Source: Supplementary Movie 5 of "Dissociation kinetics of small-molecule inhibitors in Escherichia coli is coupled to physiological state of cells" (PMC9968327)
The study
The authors use Hoechst 33342 (HCT), a benzimidazole-derivative DNA-binding inhibitor, as a model drug to study how a small-molecule inhibitor binds to and unbinds from its target inside living E. coli cells, under different growth conditions and drug treatments.

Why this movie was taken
It is the translation-inhibition condition. Wild-type E. coli (K-12 NCM3722) were pre-incubated with 1 µM HCT and with 20 µg/ml chloramphenicol, a translation inhibitor (the supplement says HCT for 1 h and then chloramphenicol for 1 h; the methods describe adding both for 45 min). They were then placed on a fresh MOPS minimal-medium 1.5% agarose pad with glucose, NH4Cl and chloramphenicol but no HCT, and imaged at 37 °C with a 60× objective. Single panel: phase contrast (cells dark on grey) with HCT fluorescence overlaid in green (false colour; the dye emits blue). HCT fluoresces when bound to DNA and loses fluorescence on unbinding. 18 frames; the printed clock runs from 3 to 72 min. Scale bar 10 µm.

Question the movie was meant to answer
When translation is inhibited and HCT is absent from the medium, what happens over time to the HCT signal in individual cells?

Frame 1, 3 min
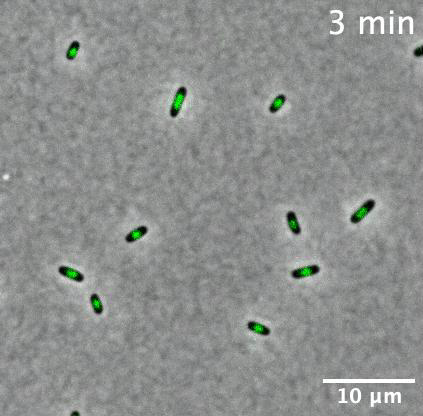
Each *E. coli* cell holds its chromosome as a nucleoid, here loaded with Hoechst (HCT), which binds the minor groove of AT-rich DNA and fluoresces strongly only while bound. The signal therefore reports HCT on its target, not all the drug in the cell. From other work, bound HCT exchanges with a free cytoplasmic pool, which is set by slow entry across the envelope and by export through pumps such as AcrAB-TolC. Growth would also dilute the drug and add new DNA sites. Chloramphenicol blocks peptide-bond formation on the ribosome, so it should stop growth and the synthesis of new pumps, while pumps already made can still work if the cell stays energised. With no HCT in the pad, the experiment asks whether bound drug leaves the DNA when growth-driven dilution is largely removed.

At 3 min the cells are still loaded: every cell lying wholly in view has HCT signal in its middle, while the DNA-poor poles stay dark. Most nucleoids form one compact central mass, longer in the longest cell. That fits the nucleoid compaction known under chloramphenicol, probably because coupled transcription, translation and membrane insertion no longer stretch the DNA, though there is no untreated cell here for comparison. The cells are separate short rods; one frame cannot show whether growth has stopped.

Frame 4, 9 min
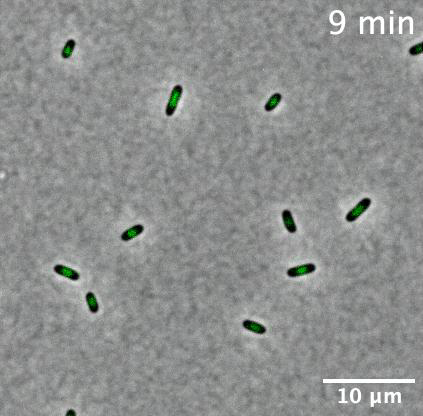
The cells are losing HCT from their DNA without growing. Between 3 and 9 min the nucleoid signal fades step by step in every cell fully in view, by about 40% on average, while the rods keep nearly the same length and none divides. Growth-driven dilution therefore cannot explain this loss. Bound HCT is probably dissociating, and the free drug is leaving for the drug-free pad faster than it rebinds, through export by pumps made before translation stopped, passive leakage, or both. Photobleaching at each exposure could contribute, and the evenly spaced exposures so far cannot separate it from unbinding.

The remaining signal stays over the same central nucleoid and the poles stay dark, so the fall looks like lower occupancy of the DNA rather than the chromosome spreading out. Cells differ in rate as well as in load: the short cell just above the nearly horizontal rod started weakest and keeps only about 40% of its signal, whereas the longest cell keeps about two thirds. A smaller starting load alone would not make the fraction lost larger, so export capacity, leakiness, or the amount of DNA available for rebinding may also differ.

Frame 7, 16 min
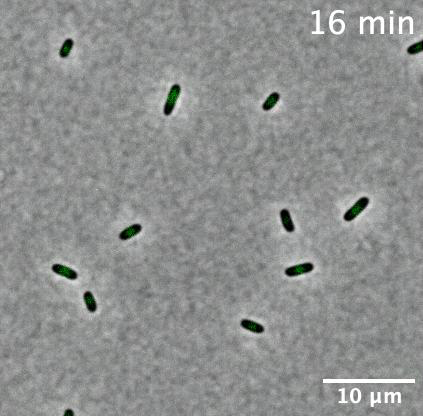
The cells keep unloading HCT without growing: every nucleoid dims gradually from 9 to 16 min, with the average signal halving in these 7 min, while the rods hold their length and none divides. The chromosome probably acts as a drug reservoir. Other work on *E. coli* nucleoids uses a Hoechst conjugate as a transiently binding DNA label (PMC12009437), so if HCT also binds briefly, a decline over minutes suggests that freed molecules often rebind before crossing the envelope. Escape from the cell, by pumps or leakage, may then set the pace more than unbinding itself. The dimming alone cannot exclude photobleaching.

The cells largely keep the brightness order they had at 9 min. The short cell above the nearly horizontal rod is now almost dark, with about 16% of its first signal, whereas the longest cell is still the brightest, with about 35%. Initial load shapes what remains, but these unequal fractions mean the cells also differ in how fast they lose drug. The weak signal persists over the nucleoids with the poles dark, so the DNA still holds some HCT; darkness in the faintest cell means little bound drug, not loss of its chromosome.

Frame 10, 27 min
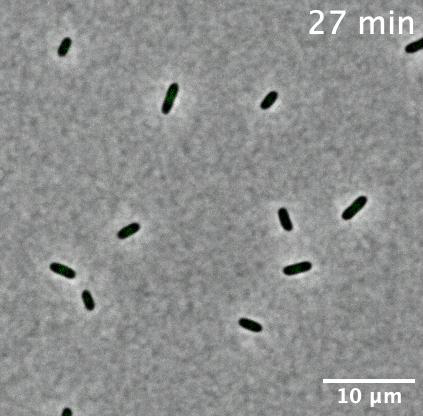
The cells have now unloaded most of their DNA-bound HCT while staying arrested. From 16 to 27 min every nucleoid dims further without a sudden drop, to about a tenth of the first signal on average: the short cell above the nearly horizontal rod loses its last clear signal, other short cells are close to dark, and the longest cell keeps a weak signal over the same stretch of nucleoid. The rods have lengthened by no more than about 1%. In the same study's movie of HCT-loaded cells without chloramphenicol, a colony of a reporter strain doubles in area about every 65 to 70 min, so 24 min of such growth would have added about a quarter. This supports a real block of growth. Even that growth would dilute the drug far more slowly than the signal falls here.

The cells also stay dark in phase contrast with sharp outlines, so they have kept their dense cytoplasm and the drug is not escaping by lysis. If the fading is mainly unbinding, efflux through existing pumps or leakage is enough, without new protein synthesis. The fractions lost are not alike: the faintest cell keeps about 2% of its first signal and the shortest cells about 5 to 7%, while the longest rods keep about 15%, so cells differ in their rate of loss, though a display cut-off at low signal could exaggerate this. Exposures are becoming sparser, yet the loss per minute has not slowed, which favours unbinding and escape over bleaching.

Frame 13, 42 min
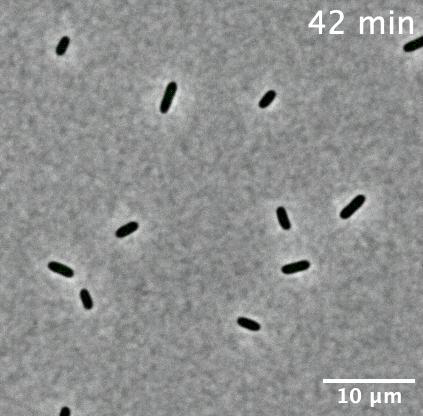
The arrested cells have nearly finished unloading HCT from their DNA. Between 27 and 42 min the remaining nucleoid signal fades gradually; most cells are now at or near the detection limit. The longest cell and the longer rod of the closely spaced pair keep similar faint traces along their middles, and the nearly horizontal rod keeps a weaker one. The absolute losses are now small, as expected if drug leaves in proportion to what remains: the signal still falls by about a tenth per minute, as it did earlier. HCT held at its tightest AT-rich sites would be expected to slow this tail, and no such slowing is seen, although a signal this close to background could hide a small slow fraction.

Only three exposures were added in these 15 min, yet the signal fell about fourfold. If each frame is one exposure, the loss per exposure is now nearly three times that at the start while the loss per minute is almost unchanged. Bleaching by the exposures alone would keep the loss per exposure steady, so unbinding and escape now look like the main cause. No cell has divided or lengthened by more than a few percent, so dilution remains negligible. The cells also remain dense and sharply outlined, with no sign of lysis. If pumps drive the escape, those made before the block have probably stayed energised.

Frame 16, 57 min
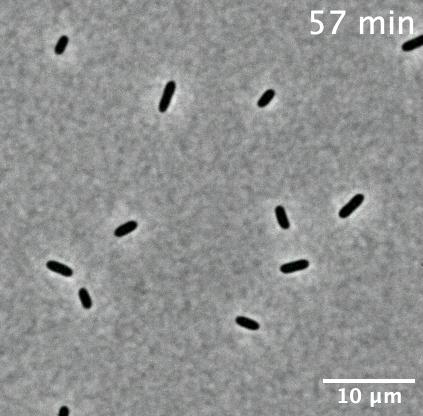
The arrested cells have now cleared their DNA of almost all detectable HCT. The longest cell and the longer rod of the closely spaced pair, the two with the clearest traces, fade gradually between 42 and 57 min. The longest cell reaches background, and the paired rod holds out slightly longer, ending barely above it at about 1% of its first signal. The other rods lose their last faint traces or are already dark. No lasting bright residue remains, which argues against a large pool of drug trapped at the tightest AT-rich sites, although a small bound fraction would be invisible here. If unbinding is the main cause, free drug has probably fallen too low to refill the sites, because the pad supplies none.

The cells keep their length to within about 3%, and none divides or loses its dense, sharp outline, so neither dilution nor lysis explains the clearance. Losing HCT does not restart growth, as expected with chloramphenicol still holding the ribosomes. Bleaching may have contributed a little, and existing pumps and passive leakage cannot be separated.

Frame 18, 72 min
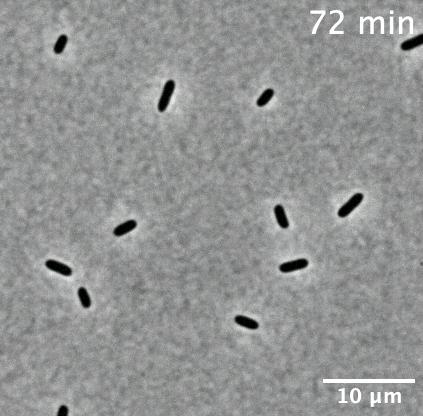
The cells did not clearly change between 57 and 72 min: no nucleoid regains a clear HCT signal, and every rod keeps its length and its dense, sharp outline. Only the longer rod of the closely spaced pair still sits marginally above background, at about 1 to 2% of its first signal, and it is close to background by 72 min. The clearance therefore holds. The few cells sit on a large drug-free pad, which probably acts as a sink, so molecules that leave are too dilute to return and rebind. For the same reason, continued darkness does not show that the pumps are still running, because even a de-energised cell would have almost no drug to take up.

Over the whole movie, the HCT signal falls gradually to or near the detection limit in every cell fully in view, with a half-life of about 5 to 9 min depending on the cell, no division and about 3% mean elongation in 69 min. The fall follows elapsed time rather than the number of exposures, so most of it is probably unbinding and escape. Arrested cells can then empty their DNA of drug without growth dilution or new proteins, using existing pumps, leakage or both. Separating these would need a pump mutant, and a direct bleaching control is still missing.

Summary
Hoechst (HCT) fluoresces while bound in the minor groove of DNA, so nucleoid brightness follows the balance between binding, unbinding and the drug's escape across the envelope. At 3 min all ten cells wholly in view carry HCT on a central nucleoid, with DNA-poor poles dark. On average about 60% of the signal remains at 9 min, 30% at 16 min, 10% at 27 min and 2% at 42 min. From 57 to 72 min the cells are at background, except for one rod that stays marginally above it. The half-life is about 5 to 9 min, depending on the cell. Meanwhile the rods lengthen by only about 3% on average, none divides, and all stay dense and sharply outlined. Growth dilution and lysis therefore cannot explain the loss. Bound HCT probably dissociates, and freed molecules leave for the drug-free pad faster than they rebind, through pumps made before chloramphenicol stopped translation, passive leakage, or both. The loss per minute stays close to a tenth of what remains, so the visible decline is largest early and then tails off.

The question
With translation inhibited and no HCT in the pad, the HCT signal falls gradually and roughly exponentially in every cell fully in view and is at or near the detection limit by about 57 min, without recovery by 72 min. The movie answers this clearly for the signal: the 3, 16 and 27 min frames show the decline, and the 57 and 72 min frames show the endpoint. It answers the mechanism partly. Stable cell length shows that growth is not required. The study's growing reporter colony without chloramphenicol doubles in area only about every 65 to 70 min, so even that growth would dilute the drug much more slowly than the loss seen here. Frames are taken every 2 min at first and every 5 min later, yet the loss per minute stays nearly constant while the loss per frame about triples. If each frame is one exposure, bleaching is not the main cause, although a direct control is missing and these are display intensities. Pumps cannot be told from leakage, and with no matched untreated cells, whether chloramphenicol slows or speeds the loss is unknown.

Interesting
1. Cells differ in how fast they release the drug, not only in load. The short rod above the nearly horizontal one has a half-life near 5 min, against about 9 min for the longest cell and the longer rod of the close pair, which keep traces to 42 min or later. Among these ten cells, shorter ones tend to lose HCT faster, while starting brightness predicts the rate poorly. Surface-to-volume ratio differs too little between such rods to explain this easily, so export capacity, leakiness or DNA available for rebinding may vary. Confidence is moderate, because ten cells are few and a display cut-off could exaggerate the rate in faint cells. Fitting raw single-cell decay rates against length, DNA content and tagged AcrB would test it.

2. Most cells, even longer ones, hold one central DNA mass. Chloramphenicol is known to contract nucleoids within minutes and keep condensing them (PMC4488752, PMC12009437), and this could also change HCT's access to DNA. I am moderately sure of the shape, but not of its cause without untreated cells. HU-mCherry imaging before and after the drug would test it.

3. No cell keeps a bright residue or reloads, and the tail does not slow. This suggests one largely releasable pool and little sharing between these sparse cells, with low confidence because a small slow fraction would lie below detection. Adding HCT back to cleared cells, and varying exposure interval and cell density, would test this.

